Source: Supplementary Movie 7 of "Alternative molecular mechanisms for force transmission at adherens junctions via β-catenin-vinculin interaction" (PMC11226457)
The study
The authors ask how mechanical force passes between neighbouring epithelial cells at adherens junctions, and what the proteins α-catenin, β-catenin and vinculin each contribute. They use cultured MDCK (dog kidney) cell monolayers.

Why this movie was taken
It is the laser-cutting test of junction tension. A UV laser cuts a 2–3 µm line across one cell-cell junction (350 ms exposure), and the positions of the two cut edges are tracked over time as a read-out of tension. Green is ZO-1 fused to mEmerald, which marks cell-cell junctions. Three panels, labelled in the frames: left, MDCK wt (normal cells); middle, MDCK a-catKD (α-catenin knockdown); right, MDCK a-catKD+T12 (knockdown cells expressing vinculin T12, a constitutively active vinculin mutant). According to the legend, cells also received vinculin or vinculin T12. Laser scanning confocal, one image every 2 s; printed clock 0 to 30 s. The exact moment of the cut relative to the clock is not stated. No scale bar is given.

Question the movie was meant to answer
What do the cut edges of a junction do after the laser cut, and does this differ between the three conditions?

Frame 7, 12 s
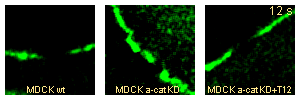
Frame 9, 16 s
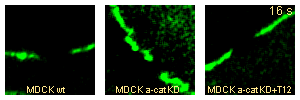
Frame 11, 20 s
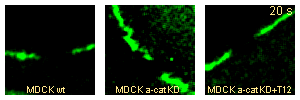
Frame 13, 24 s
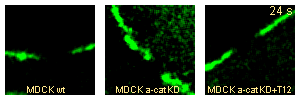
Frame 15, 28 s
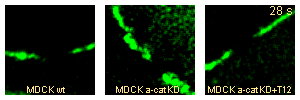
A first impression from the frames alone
The knockdown junction keeps creeping open after wild type and T12 have plateaued. Frames: the wild-type and T12 gaps appear almost fully within the 10-12 s interval and then change little. The knockdown gap starts smallest and nearly doubles by 30 s, with a pause at 24-28 s. The ZO-1 segment behind the upper tip shifts with it, so loss of tip signal is not the whole cause. Established: for a simple viscoelastic junction, the relaxation time is drag divided by stiffness, and the final opening is tension divided by stiffness. Inference: α-catenin loss may change the mechanics around the junction (slower, softer, or a kinked belt taking up slack) as well as its tension. If so, an early-time comparison overstates the difference in tension. One junction only.

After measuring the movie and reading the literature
Cut junction without α-catenin keeps slowly opening
After a laser cut, the one α-catenin-poor junction filmed keeps pulling apart slowly for 18 seconds while the one normal junction nearly stops within about 6 seconds; the paper's own averaged curve already shows a weaker version of this, without comment.

What could not be tested comes first. The movie holds one junction per condition, no other movie shows a laser cut, and individual recoil tracks were not available. Cause is therefore open.

A junction under tension springs apart when cut. The first reader saw that the α-catenin knockdown junction went on opening after the others had stopped. That is correct for this junction (1 of 1; 0 of 1 wild type; none detectable in 1 T12). From frame 7 its gap grows from 12.7 to 21.2 px at frame 15, and to 24.8 px at frame 16, where a fading tip exaggerates it. The slope is 0.42 +/- 0.04 px/s; wild type is flat and T12 is too noisy to separate from flat.

Fading tips could imitate movement, so I followed ZO-1 features behind them. All seven knockdown boxes move away from the cut, in opposite directions on the two sides and less with distance. Their separation reaches 5.5 px, against 3 px in wild type, where most comes within about 6 s. Yet this is only half of the added gap; the upper tip region also loses over 40% of its signal in eight seconds, and the far lower end barely moves. The reported pause is not seen in the landmarks.

The landmarks also limit the read-out itself. In wild type a 33-36 px gap is there in the first cut frame, while features about 25 px from its centre have parted by under 2 px. A third of the visible ZO-1 had lain in that gap. Much of the first gap is destroyed or bleached junction, so the small first gap of the knockdown may partly be a smaller or incomplete cut.

The authors already plot the behaviour. In Fig. 4d the mean of 13 knockdown junctions goes from about 2.7 um at 2 s to 3.9 um at 30 s and still rises, while wild type and T12 settle near 4.3 um. The text uses only the first 2 s and reads it as tension. The shortfall is about 24% at 2 s and 11% at 30 s. So the early figure exceeds the difference in final opening; whether it exceeds the difference in tension cannot be told without drag and stiffness.

A cortactin study handled this by fitting a Kelvin-Voigt model, and the anillin study found recoil speed and vinculin recruitment parting company (checks for the two papers' own text). I found no report of slowed relaxation after α-catenin loss, in a limited search. The fair next step is to fit the existing source tracks one by one, with cut length subtracted.

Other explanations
1. Ablated or bleached length differs between cuts, so the small first KD gap partly reflects a smaller or incomplete cut that opens later (about 50% as a substantial contributor, compatible with the main explanation). For: KD gap of 12 px in the first cut frame with no landmark separation (-0.5 px); wt landmarks moved only 1.6 px for a 33-36 px gap; ZO-1 share in first gap KD 11%, T12 20%, wt 33%. Against: the group difference in 13-15 junctions. Untested: cut lengths are not reported per junction.
2. Fading or disassembly of the KD tip: explains up to about half of this junction's added gap. For: tip-region signal drops by over 40% in frames 7-11 while the segment behind keeps its signal. Against as the whole cause: 7 of 7 KD boxes move outward.
3. Drift (under 5%): opposite motion on the two sides excludes rigid drift; landmarks were still before the cut (SD 0.2 px).
4. Kinked belt taking up slack (about 20%): the junction is kinked; straightening was not measured.
5. Active contraction or wound response (about 15%): untested.
6. Display clipping: cores are saturated, but the rise is the same at 5 of 5 thresholds.

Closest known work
Nearest: PMC11226457 (opened, source): same experiment and same slow KD rise in Fig. 4d, uncommented. Left as new: landmark proof that it is movement in 1 junction, that much of the first gap is removed signal in the wt example, and the question of drag or stiffness.
PMC5629210 (opened, passages): cortactin knockdown in Caco-2 slows initial recoil; authors state that drag also matters, fit Kelvin-Voigt, find rate constants unchanged and conclude that contractility fell. Same method and question; different protein, opposite outcome for rate constant.
PMC6424563 (opened, passages): anillin in Xenopus; recoil speed moved opposite to vinculin recruitment, explained by medial-apical actomyosin. Same caution; different protein and system.
PMC6269467 and PMC10511042 (opened by word search): α-catenin mutants, no junction laser-cut passage found.
10 searches of titles and abstracts found no report of slower relaxation after α-catenin loss; weak evidence of absence.

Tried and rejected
T12 template matching: uniform straight line, can slide, so only 'none detected' is claimed. KD lower-stump kymograph shifts: low correlation (0.25-0.6), replaced by 2-D matching (0.90 or better after the cut); before the cut the lower tip does not exist as a feature (r 0.58), so only post-cut slopes are used for it. wt gaps at thresholds 160-200: fragmentation. Rigid drift: rejected by opposite motion. FRAP movie as uncut control: different scale and treatment, frame-wide drift 0.6-1.6 px in about 120 s, not a valid match. Exponential fits to by-eye Fig. 4d values: indicative only.

